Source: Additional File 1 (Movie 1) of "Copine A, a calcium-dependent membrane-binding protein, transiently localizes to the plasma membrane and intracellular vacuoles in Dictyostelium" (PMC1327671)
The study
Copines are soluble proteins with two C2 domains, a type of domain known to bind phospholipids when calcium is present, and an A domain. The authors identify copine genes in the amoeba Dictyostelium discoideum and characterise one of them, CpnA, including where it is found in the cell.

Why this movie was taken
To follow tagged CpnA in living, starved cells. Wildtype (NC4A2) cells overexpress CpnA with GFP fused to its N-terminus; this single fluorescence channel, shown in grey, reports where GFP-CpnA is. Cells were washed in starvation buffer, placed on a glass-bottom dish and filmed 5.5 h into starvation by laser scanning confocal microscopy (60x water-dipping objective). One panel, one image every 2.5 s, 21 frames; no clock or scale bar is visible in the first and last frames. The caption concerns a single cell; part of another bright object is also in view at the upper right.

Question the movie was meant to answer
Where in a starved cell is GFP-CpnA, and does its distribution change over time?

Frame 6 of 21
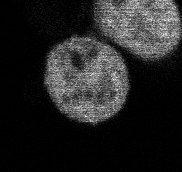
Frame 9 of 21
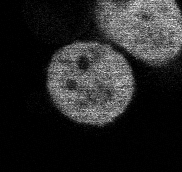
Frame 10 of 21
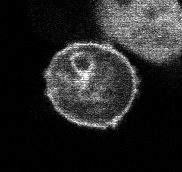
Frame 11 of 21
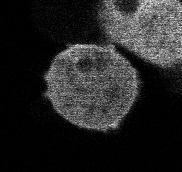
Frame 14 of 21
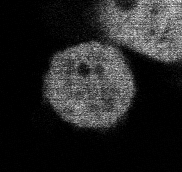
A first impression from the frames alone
One all-or-none, cell-autonomous switch of CpnA to membranes, over in less than 7.5 s. Seen: GFP-CpnA is diffuse in frame 9. In frame 10 it lines the entire plasma membrane and an internal ring while the cytosol dims. By frame 11 most is released, and the rim is essentially gone by frame 12. No graded approach is seen at 2.5 s sampling, no side of the cell is favoured (including the side facing the neighbour), and the neighbour stays diffuse. Known: C2 domains can bind phospholipids when calcium is present. Inference: a global, spontaneous calcium spike within one cell is likelier than a shared cAMP wave, because cells this close should see a similar external signal. The neighbour could instead be out of phase or refractory. One event says nothing about periodicity.

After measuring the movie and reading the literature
Brief copine burst onto one cell's membranes
In one starved amoeba a calcium-sensing protein jumps from the cell fluid onto its membranes for a few seconds while the cell beside it stays unchanged, an event the source paper itself prints and attributes to a probable calcium spike.

The causal tests this finding needs are absent: no calcium reporter, no C2 mutant, no matched starved control and no laser-dose series. What follows is one event in one cell.

That event is real. For nine frames GFP-CpnA fills the cytoplasm. In frame 10 it coats the plasma membrane and an internal ring. The rim-to-inner ratio, near 1 before, is 2.48 in frame 10, 1.27 in frame 11 and 1.06 in frame 12. Mid-cell signal falls from 104 to 70 and recovers over several frames, while total cell signal changes by less than 1% between frames 9 and 10. The protein moves; it is not bleached or lost from focus. The one neighbour, scanned in the same frame, does not change.

The wording needs trimming. 'All-or-none' is unsupported: about a third of the mean mid-cell signal is lost, frame 11 is intermediate, and the rise is faster than the sampling. 'No side favoured' is rough, since rim peaks range from 111 to 169.

The behaviour recurs in 4 of 4 other starved-cell movies, but not as a stereotype. S2 has two events, the first uneven and the second fading over several frames. S3 has repeated, graded peaks. In S5 three cells start near frames 8, 18 and 32, and some hold the label for tens of seconds. S4 cuts against strict autonomy: one cell dims in frames 11, 13 and 14 while the cell above it is labelled, and a third shows a rim by eye in frames 13-14. An automatic count failed its positive control and was dropped.

A brief calcium rise is the best explanation, by inference. In ruptured cells GFP-CpnA labels these membranes, but not in EGTA, and GFP alone does not. Ionophore experiments agree. The trigger is open. A shared cAMP wave fits poorly with spread onsets, fast repeats and the failed cAMP addition of 2005. Later work found that cAMP can recruit CpnA, weakly and often not at all, and the S4 overlap keeps a shared signal possible. Laser or mechanical stress remains serious, since the authors mention blebbing and laser damage.

None of this is new. Figure 4A prints this event, and the text reports rarity, duration, asynchrony, the calcium-spike idea and the case against cAMP. What remains is the per-frame measurement and the correction that these events are graded and variable. A crescent in one S4 cell is a weak separate lead.

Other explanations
All concern the trigger except 4 and 5; probabilities are judgements.
1. Laser or mechanical stress opening calcium entry (about 40%). For: the authors raise it; small bumps in main f10-12; bulges at events in S2 and S4; Piezo-dependent calcium rise with blebbing under load. Against: only 1-4 per 100 cells respond, more often after longer starvation. No dose test.
2. Intrinsic developmental spiking, e.g. prestalk-like cells (about 30%). For: rarity, starvation dependence, repeats 5-12.5 s apart in S3 where clear. Against: no fate marker, short imaging.
3. Shared external signal such as a cAMP wave (about 18%, raised after the S4 check). For: 3 S4 cells overlap at f14 and two start within about 5 s; cAMP can move CpnA at about 7-9 s for about 15 s. Against: unlabelled neighbours in main and S2, spread onsets in S5, the 2005 null with added cAMP, the subtle and often absent 2018 CpnA response, and waves 6-7 min apart. A silent neighbour may be refractory, so it excludes nothing. No lag statistics were possible.
4. Lipid or pH change without calcium (about 12%). Against: mostly calcium-dependent binding. Not tested here.
5. Optical or file artefact (<2%). Against: neighbour unchanged in the same frame, signal conserved, Figure 4A prints the sequence.

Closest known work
Nearest: PMC1327671 (source, opened): same event, same calcium-spike explanation, same argument against cAMP, same asynchrony. Left as new: only per-frame numbers and the correction that events are graded and variable.
PMC6048903 (opened): all tagged copines move to the plasma membrane after cAMP; CpnA at about 7-9 s for about 15 s, subtly, often not at all; ionophore needs calcium. Differs: evoked in caffeine-treated cells.
PMC9300675 (opened): calcium waves in aggregation, irregular mechanically linked bursts in slugs; no copine.
PMC7007555 (opened): load raises calcium through Piezo, with blebbing; no copine.
PMC13696953 (opened): GCaMP3 response to cAMP peaking at about 12 s; slower than this event.
PMC7226253 and PMC4946917 (not opened, abstracts only): laser wounding and calcium in Dictyostelium; repetitive PKC translocation in beta cells.

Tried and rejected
- A check radial edge failed in frame 10 (dim cytosol below threshold); replaced by outside-in edge.
- A check segmentation of touching S4/S5 cells: missing values, unreliable peaks; not relied on.
- A check automatic event count in S4/S5: it missed the main frame 10 event (1.04), so its nulls in S4 do not count and were discarded; only its picture is used. Event counts are therefore by eye plus checks.
- A check rim measure detects main frame 10 (1.84 against 1.04-1.38 before), but its S4 'C' trace is confounded by cell rounding after frame 16 and does not isolate the rim seen by eye at 13-14.
- Outline growth as true swelling: mostly not separable from rim brightening.
- Focus, bleaching, duplicate frames, saturation: tested, rejected.
- Laser-stress literature search: nothing decisive.

